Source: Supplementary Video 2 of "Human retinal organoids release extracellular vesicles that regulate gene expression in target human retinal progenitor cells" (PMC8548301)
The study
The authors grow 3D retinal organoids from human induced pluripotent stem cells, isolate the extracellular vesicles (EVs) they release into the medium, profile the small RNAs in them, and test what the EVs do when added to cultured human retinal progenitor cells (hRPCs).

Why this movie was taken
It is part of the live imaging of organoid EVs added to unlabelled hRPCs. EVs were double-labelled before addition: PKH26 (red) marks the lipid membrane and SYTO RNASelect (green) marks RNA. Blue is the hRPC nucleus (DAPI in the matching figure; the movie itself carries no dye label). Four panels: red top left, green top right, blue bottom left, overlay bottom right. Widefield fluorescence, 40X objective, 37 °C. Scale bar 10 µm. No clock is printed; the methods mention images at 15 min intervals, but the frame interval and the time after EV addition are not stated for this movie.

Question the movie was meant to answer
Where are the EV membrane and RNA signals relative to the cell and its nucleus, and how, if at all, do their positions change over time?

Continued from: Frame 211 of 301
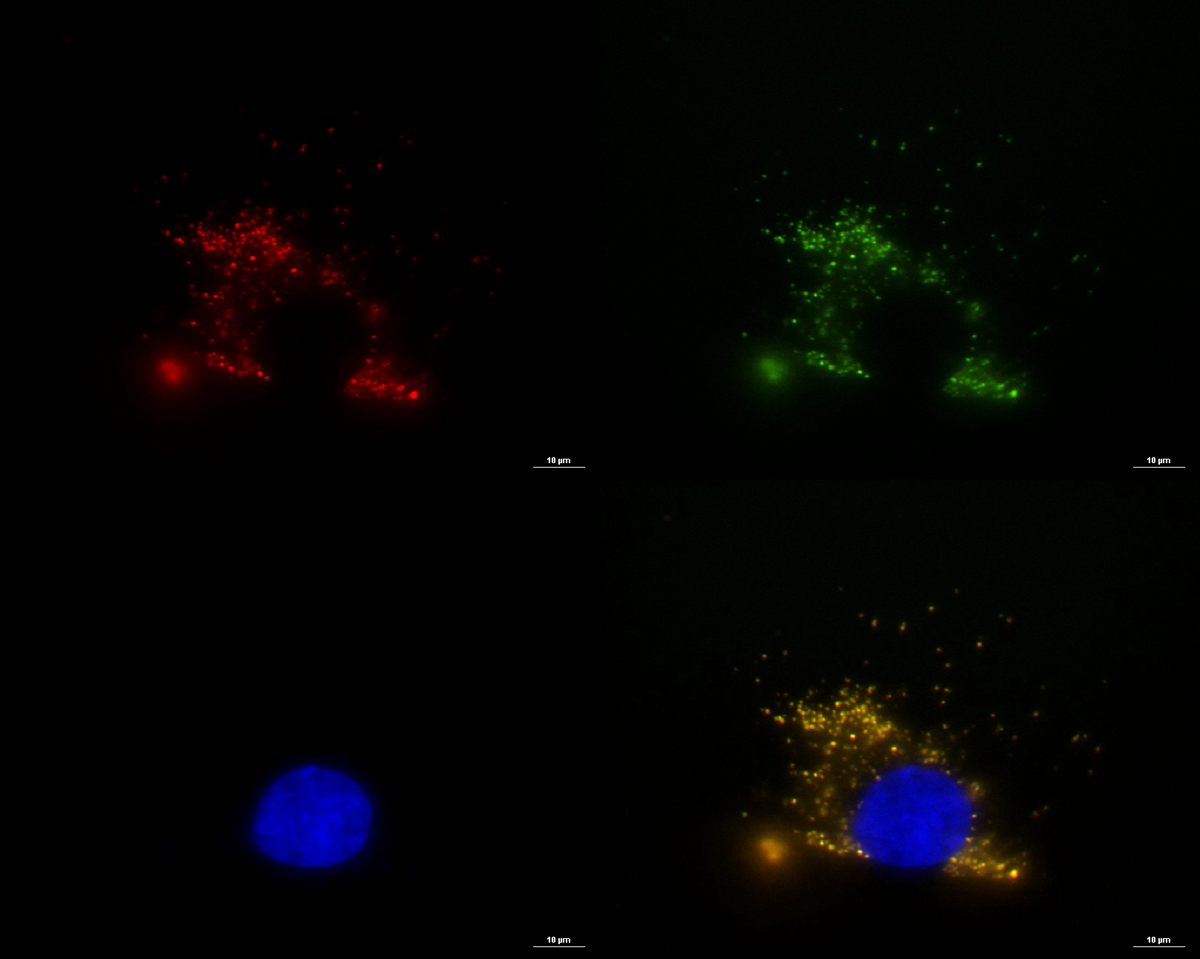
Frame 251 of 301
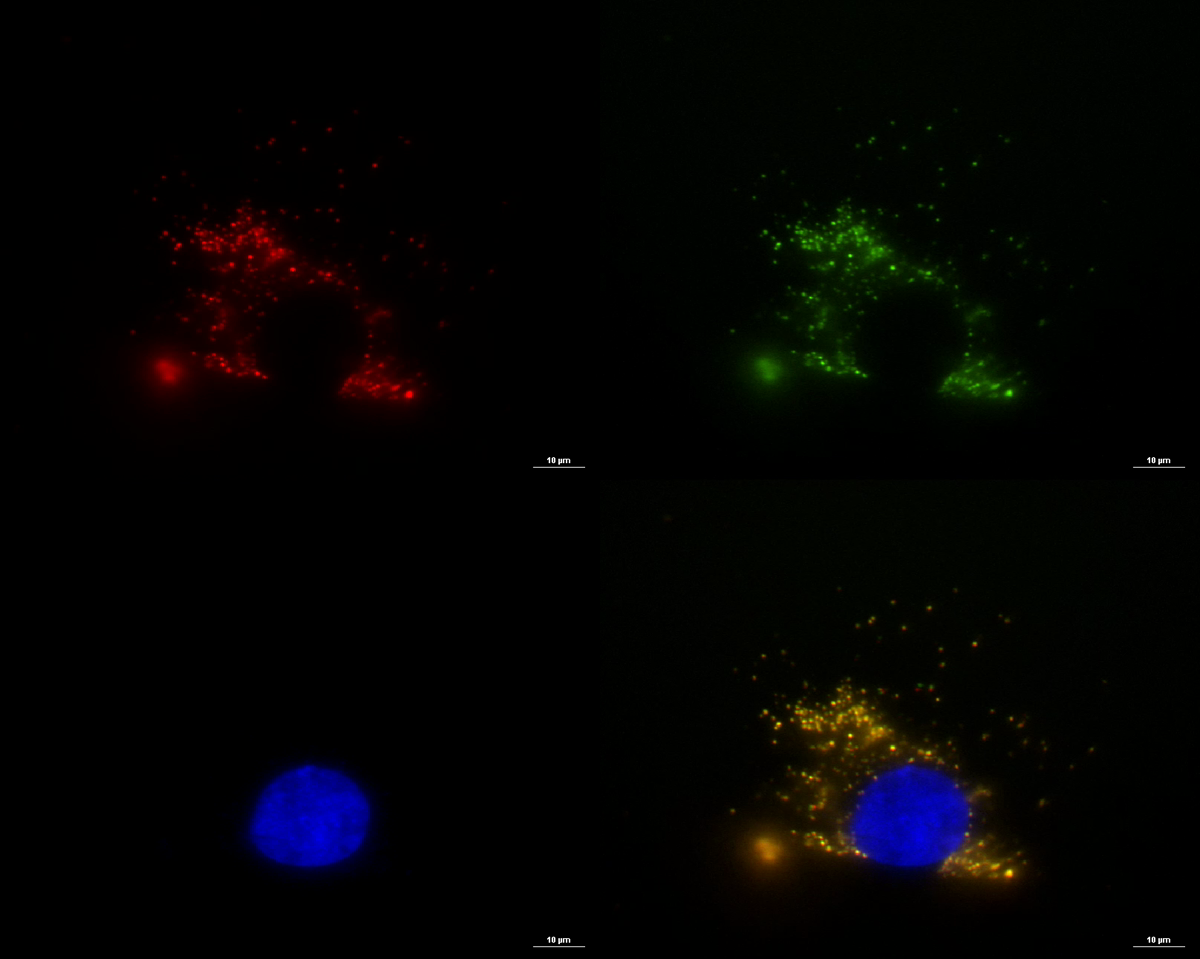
The progenitor cell now moves several outlying EV compartments inward while its perinuclear store holds. The gap noted earlier beside the large cluster has partly filled, and puncta form a nearly continuous row over the nuclear edge. They may have been carried around the nucleus or risen into focus.

Across the nucleus, the close pair seems to advance inward by 3 to 4 µm per image at first, then can no longer be told from its neighbours. Split PKH26 and SYTO RNASelect spots follow in this region, but by the end most puncta there overlap and several sit closer to the nucleus. Dynein-driven runs would do this, though identities are uncertain. One outermost punctum, isolated enough to follow, comes in steadily by about 4 µm in total. So even a pace could be transport or the cell edge drawing in. New splits of up to about 1 µm show between the large cluster and the outliers. Again, splitting accompanies movement rather than accumulating, favouring motion between exposures over RNA release.

The nucleus and the lower cluster's tip shift by 0.5 to 0.8 µm while isolated fixed spots stay put, so the cell keeps creeping toward the diffuse body, which wavers by about as much on its own. The nuclear area still gains neither EV label.

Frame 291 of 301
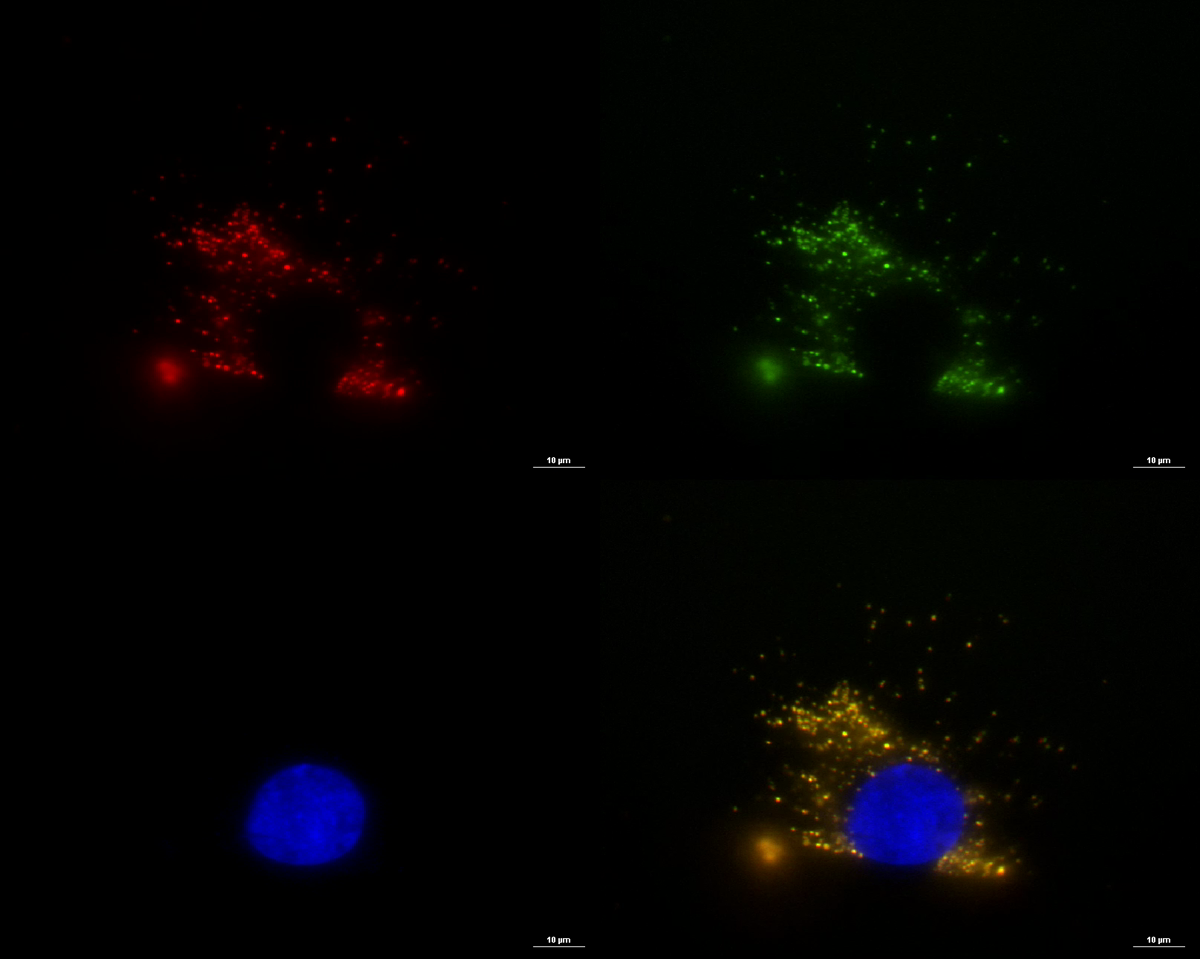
The progenitor cell keeps its perinuclear store and is still moving single compartments at the periphery, some now apparently inward. Across the nucleus, split PKH26 and SYTO RNASelect spots appear early and are fewer by mid-interval, but at least three splits of under 1 µm are present there again at the end. The changing places favour motion between exposures over RNA release, without excluding it. One of the outermost puncta there stays nearly put at first, then seems to travel several micrometres inward late on, as a dynein-driven run would, though a neighbour could be mistaken for it.

Beyond the large cluster, three double-labelled puncta line up late in a short row pointing outward; they may share a microtubule track.

The nucleus, clusters and many outliers shift about 1 µm toward the diffuse body, which barely moves, and the lower cluster's tip by about 1.5 µm. Isolated spots away from the clusters stay fixed, so this is cell movement rather than stage drift, and the diffuse body is likely not carried with the cell. The nuclear area still gains neither EV label, so the movie gives no evidence of RNA entering the nucleus.

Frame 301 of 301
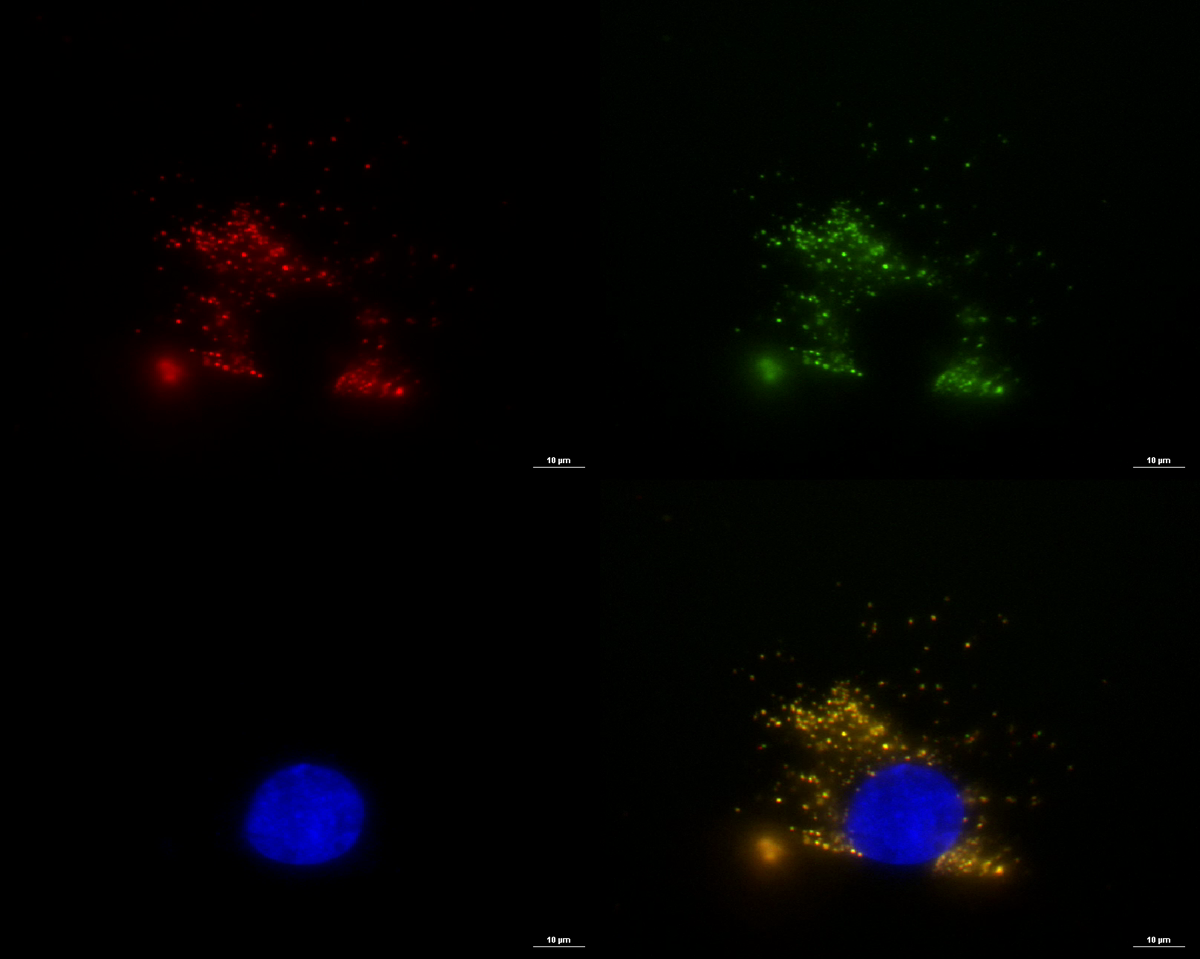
The progenitor cell ends the movie with its EV cargo still stored beside the nucleus and a few outer compartments repositioned. Across the nucleus, several outliers end about 1 to 2 µm farther inward as a group, which could reflect local cell retraction as well as dynein-driven transport. Beyond the large cluster, the three-punctum row breaks up, with one apparently ending about 3 µm to the side, so any shared track was not lasting. Small PKH26/RNA splits persist among the outliers, and another appears beside the large cluster, while most puncta still overlap.

All these changes arrive in the single new image that ends the movie, because each acquired image is held for ten frames. Positions can be compared from image to image, but the path and speed between images, and whether a punctum paused on the way, cannot be read.

Overall, membrane and RNA mostly stay together outside the nucleus, with no visible nuclear RNA delivery, though dim released RNA could escape detection.

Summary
A human retinal progenitor cell has gathered organoid EVs into compartments beside its nucleus. Other work suggests these are mostly endosomes (PMC11648447), which elsewhere form a quiet perinuclear cloud with a few fast peripheral vesicles moved by dynein and kinesin (PMC4930482); no endosome, microtubule or motor is labelled here. From frame 1, most puncta carry both PKH26 and SYTO RNASelect, concentrated in one large cluster and flank groups, with sparse outliers. Individual puncta change position in several directions while the clusters persist. Small splits between labels come and go without accumulating; some remain at frame 301.

The cell also creeps throughout. Between frames 1 and 301 the nucleus moves about 3.7 µm, some 3 µm of it toward the diffuse body and the rest toward the large cluster. Two isolated spots away from the clusters stay fixed within about 0.2 µm, so this is not stage drift. The far side draws in more than the nucleus moves: the lower cluster's tip by about 7 µm and a well-followed outermost punctum by almost 9 µm, mostly after frame 131. Inward change there need not be dynein-driven. The movie holds only 31 images, each shown for ten frames, so real times and speeds are unknown.

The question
Partly answered. Membrane and RNA labels lie together in puncta outside the nucleus, in frames 1, 51, 171, 251 and 301. From frame 21 on, roughly 86–90% of PKH26 puncta have an RNA punctum within 0.4 µm, against about 5% by chance, and this does not fall steadily. Individual puncta move, and those opposite the diffuse body end nearer the nucleus, mainly after frame 251, as that side of the cell draws in. Neither label accumulates in the nuclear area. Puncta with clear splits also moved somewhat farther between images, which weakly favours motion between sequential exposures over real separation. The RNA channel's early brightening reaches cell-free areas, with no matching PKH26 change, so it is background rather than release. The movie cannot show uptake, which precedes frame 1, prove that every punctum is internal, or exclude dim released RNA. It shows one cell, without clock, membrane marker or dye-only control; PKH26 can form particles that cells take up like EVs (PMC12087298).

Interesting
1. The lower cluster shortens from about 16 to 13 µm, and its bright tip comes roughly 3 to 4 µm closer to the nucleus (frames 1–301), while the flank facing the diffuse body shifts less than the nucleus. This could be rear retraction during migration. Moderately sure; a plasma-membrane label plus more substrate beads would test it.

2. EV compartments collect mainly on one side of the nucleus and leave the opposite edge almost empty throughout. This may mark the centrosome and lysosome side, or simply the cell's shape. The asymmetry is clear, its cause uncertain; pericentrin, LAMP1 and membrane labels, with nocodazole, would test it.

3. The nucleus shows no nucleolar SYTO RNASelect signal, although this dye is used as a nucleolar stain in cells (PMC5056391). Detectable dye leakage may therefore be small, supporting retained RNA cargo. Low to moderate confidence, since dilute dye could be invisible; free-dye and EV-free controls, then detergent permeabilisation, would calibrate sensitivity.

